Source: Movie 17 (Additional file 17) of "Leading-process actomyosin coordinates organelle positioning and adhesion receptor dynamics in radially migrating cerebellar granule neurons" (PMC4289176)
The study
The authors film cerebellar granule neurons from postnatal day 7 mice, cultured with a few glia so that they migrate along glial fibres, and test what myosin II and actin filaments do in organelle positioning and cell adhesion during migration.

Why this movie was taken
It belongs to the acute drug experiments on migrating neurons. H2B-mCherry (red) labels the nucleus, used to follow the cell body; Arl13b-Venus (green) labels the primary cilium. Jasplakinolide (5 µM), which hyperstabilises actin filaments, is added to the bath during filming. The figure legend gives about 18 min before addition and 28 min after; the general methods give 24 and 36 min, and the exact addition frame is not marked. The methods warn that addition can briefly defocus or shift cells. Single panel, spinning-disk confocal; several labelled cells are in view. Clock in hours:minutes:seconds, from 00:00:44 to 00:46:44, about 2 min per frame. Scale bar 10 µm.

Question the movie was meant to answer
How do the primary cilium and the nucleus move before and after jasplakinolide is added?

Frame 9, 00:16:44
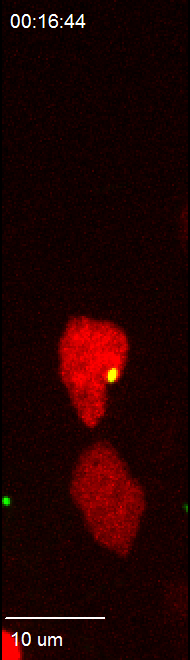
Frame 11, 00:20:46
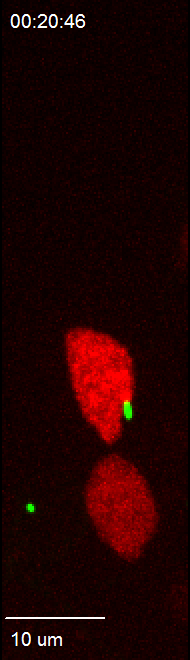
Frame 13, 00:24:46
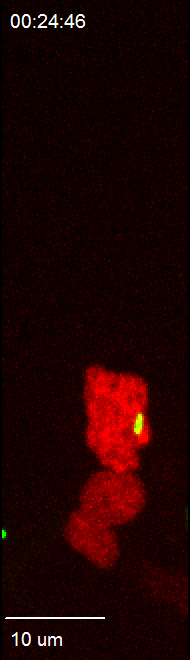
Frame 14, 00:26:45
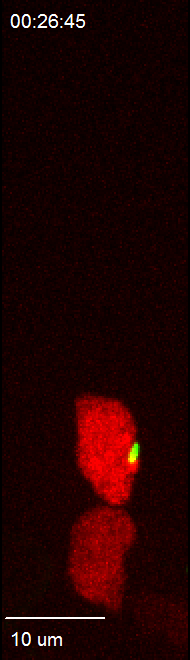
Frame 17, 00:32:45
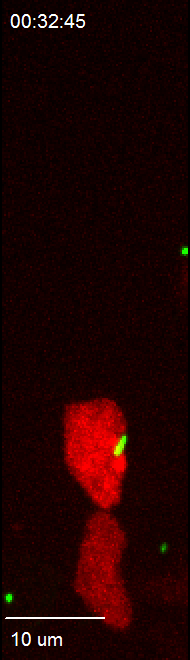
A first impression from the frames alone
The upper neuron's cilium nearly doubles in apparent length during slowing and stall. Frames: Arl13b-Venus is a compact spot or short rod of about 1.3-1.5 µm during fast migration. It is about 2 µm by frames 12-14 and about 2.5 µm by frames 18-21, then roughly 2.3 µm at the end. The notes describe pivoting but not lengthening. Established knowledge: cilium length responds to actin perturbation, and the usual report is lengthening after actin is disrupted. Inference: either the cilium grows as actin turnover or cell advance slows, or it tilts from steep to flat in the image plane as the nucleus relaxes. The increase is gradual and seems to start before the later stated addition time, so it may follow slowing of migration rather than the drug. A 1 µm gain in 10-20 min would be fast for true growth, which favours tilt.

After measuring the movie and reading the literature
A cilium looks longer, perhaps by lying flatter
In one crawling brain cell the small antenna called the primary cilium looks about one and a half times longer in the second half of the film, starting before the drug probably went in, and it may have swung flatter rather than grown, which the film cannot settle.

The test that would decide this, cilium length in the original z-stack, cannot be run here, so tilt against growth stays open.

What is seen, in one cilium of one cell: projected length averages 1.64 um in frames 1-9 and 2.33 um in frames 14-24, with the same ratio at six thresholds and unchanged width. With blur removed it goes from 1.11 to 1.85 um, again at three intensity floors. The change point is about frame 10. None of the three other cilia in the field lengthens comparably and one appears to shorten, so field-wide focus or display is not the cause. At the same time the rod stops turning: rms in-plane turn between frames falls from 35 to 6 degrees.

What it means is inferred. Early on the cilium turns by tens of degrees between frames and its length drops as well as rises by 0.5-0.7 um in two minutes, which suits a rod tipping in and out of the image plane better than growth. Two untreated cilia also vary widely, 0.77-1.38 and 0.29-1.13 um, and one visibly swings round its basal body. Projection is known to underestimate angled cilia. A rod of 1.85 um rising 1.2-1.7 um in z would explain the early values. I put tilt at about 65%.

Several measurements go against it. No early value reaches any late one. Late length still scatters by 0.27 um rms while the pose is steady, against 0.37 um early, so part of the early swing is noise. End-to-end length of the movie 12 cilium varies only 1.63-1.94 um. Real growth keeps about 20%.

The lengthening begins as the neuron slows towards the nucleus below it. Fig. 6A's last pre-drug panel looks like frame 14 and already shows the long rod, so the drug is an unlikely trigger. That match is by eye; taken literally, the legend's 18 min would coincide with frame 10.

It does not repeat as a sustained step in 0 of 3 measured movies. Movie 11 shows no consistent link to pausing, and movie 16 overlaps before and after blebbistatin. Fig. S1 shows a compact cilium before and after jasplakinolide in another cell.

The paper measures velocity and does not mention length or tilt, though Fig. 6A displays the change. Figs 4, 5 and 7 add no length data. One cell, a flat display and a known measurement effect: scored low.

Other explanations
1. True growth of axoneme or membrane, about 20%, untested. For: lasting step with no overlap; tapered dim tip in frames 20 and 22; clipped integrated signal up from about 6.5k to 8.5k. Against: early falls of 0.5-0.7 um in two minutes; 0.09 um/min seems fast (inference); granule-cell cilia shorten with differentiation.
2. Arl13b-Venus spreading into a dim tip, about 7%, untested. For: tapered tip. Against: length at the saturated level also rises, 1.33 to 1.83 um.
3. Jasplakinolide as trigger, about 5%. For: the paper's legend gives 18 min, which on the movie clock would coincide with frame 10, so the exclusion rests on the by-eye figure match and on the 24 min in the Methods. Against: those two. The drug may still help hold the late pose.
4. Focus, gain or threshold artefact, about 3%. Against: six thresholds and three floors agree, width constant, other cilia differ.
5. A general link of length to pausing: not supported. Movie 11 gives no consistent link: 1.8-2.1 um in frames 4-11 with the nucleus nearly still, 1.5-1.7 um in frames 12-18 still paused, 1.7-2.0 um during nuclear movement (frames 19-24). Movie 16 overlaps before and after blebbistatin (1.05-1.68 and 1.0-1.43 um).

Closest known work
Nearest: PMC4750300 (opened): projections underestimate the length of angled cilia. Same measurement effect, but fixed cells, not a moving neuron. What is left as new is only the single-cell description of an end to tumbling with a longer projected length.
PMC9658458 (review, opened): neuroblast cilia extend from the surface before nuclear movement and withdraw around pauses, length 600-700 nm regardless of state; differs from an apparent lengthening during slowing.
PMC11320830 (opened): granule-cell cilia are short, shorten on differentiation and are often intracellular; no live tilt or growth in the passages read.
PMC7252506 (opened): Arl13b+ particle truly elongates in new chick neurons; similar look, different stage.
PMC5552318 (opened): jasplakinolide induces cilium formation in RPE1 cells; not minutes-scale lengthening.

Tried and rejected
Threshold dependence (six levels; three floors). Global focus or gain (other cilia do not follow). Repeated frames (consecutive-frame difference never below 3.18). Background registration failed as a drift reference because it locked on the cells; neighbour distances were used, though neighbours may move too. Raw speed against length (Spearman -0.56) is confounded with time and drift. Intensity test of tilt was blocked by saturation. My earlier statement that movie 11 is the reverse of lengthening in pauses was dropped: its pause includes both longer and shorter frames.

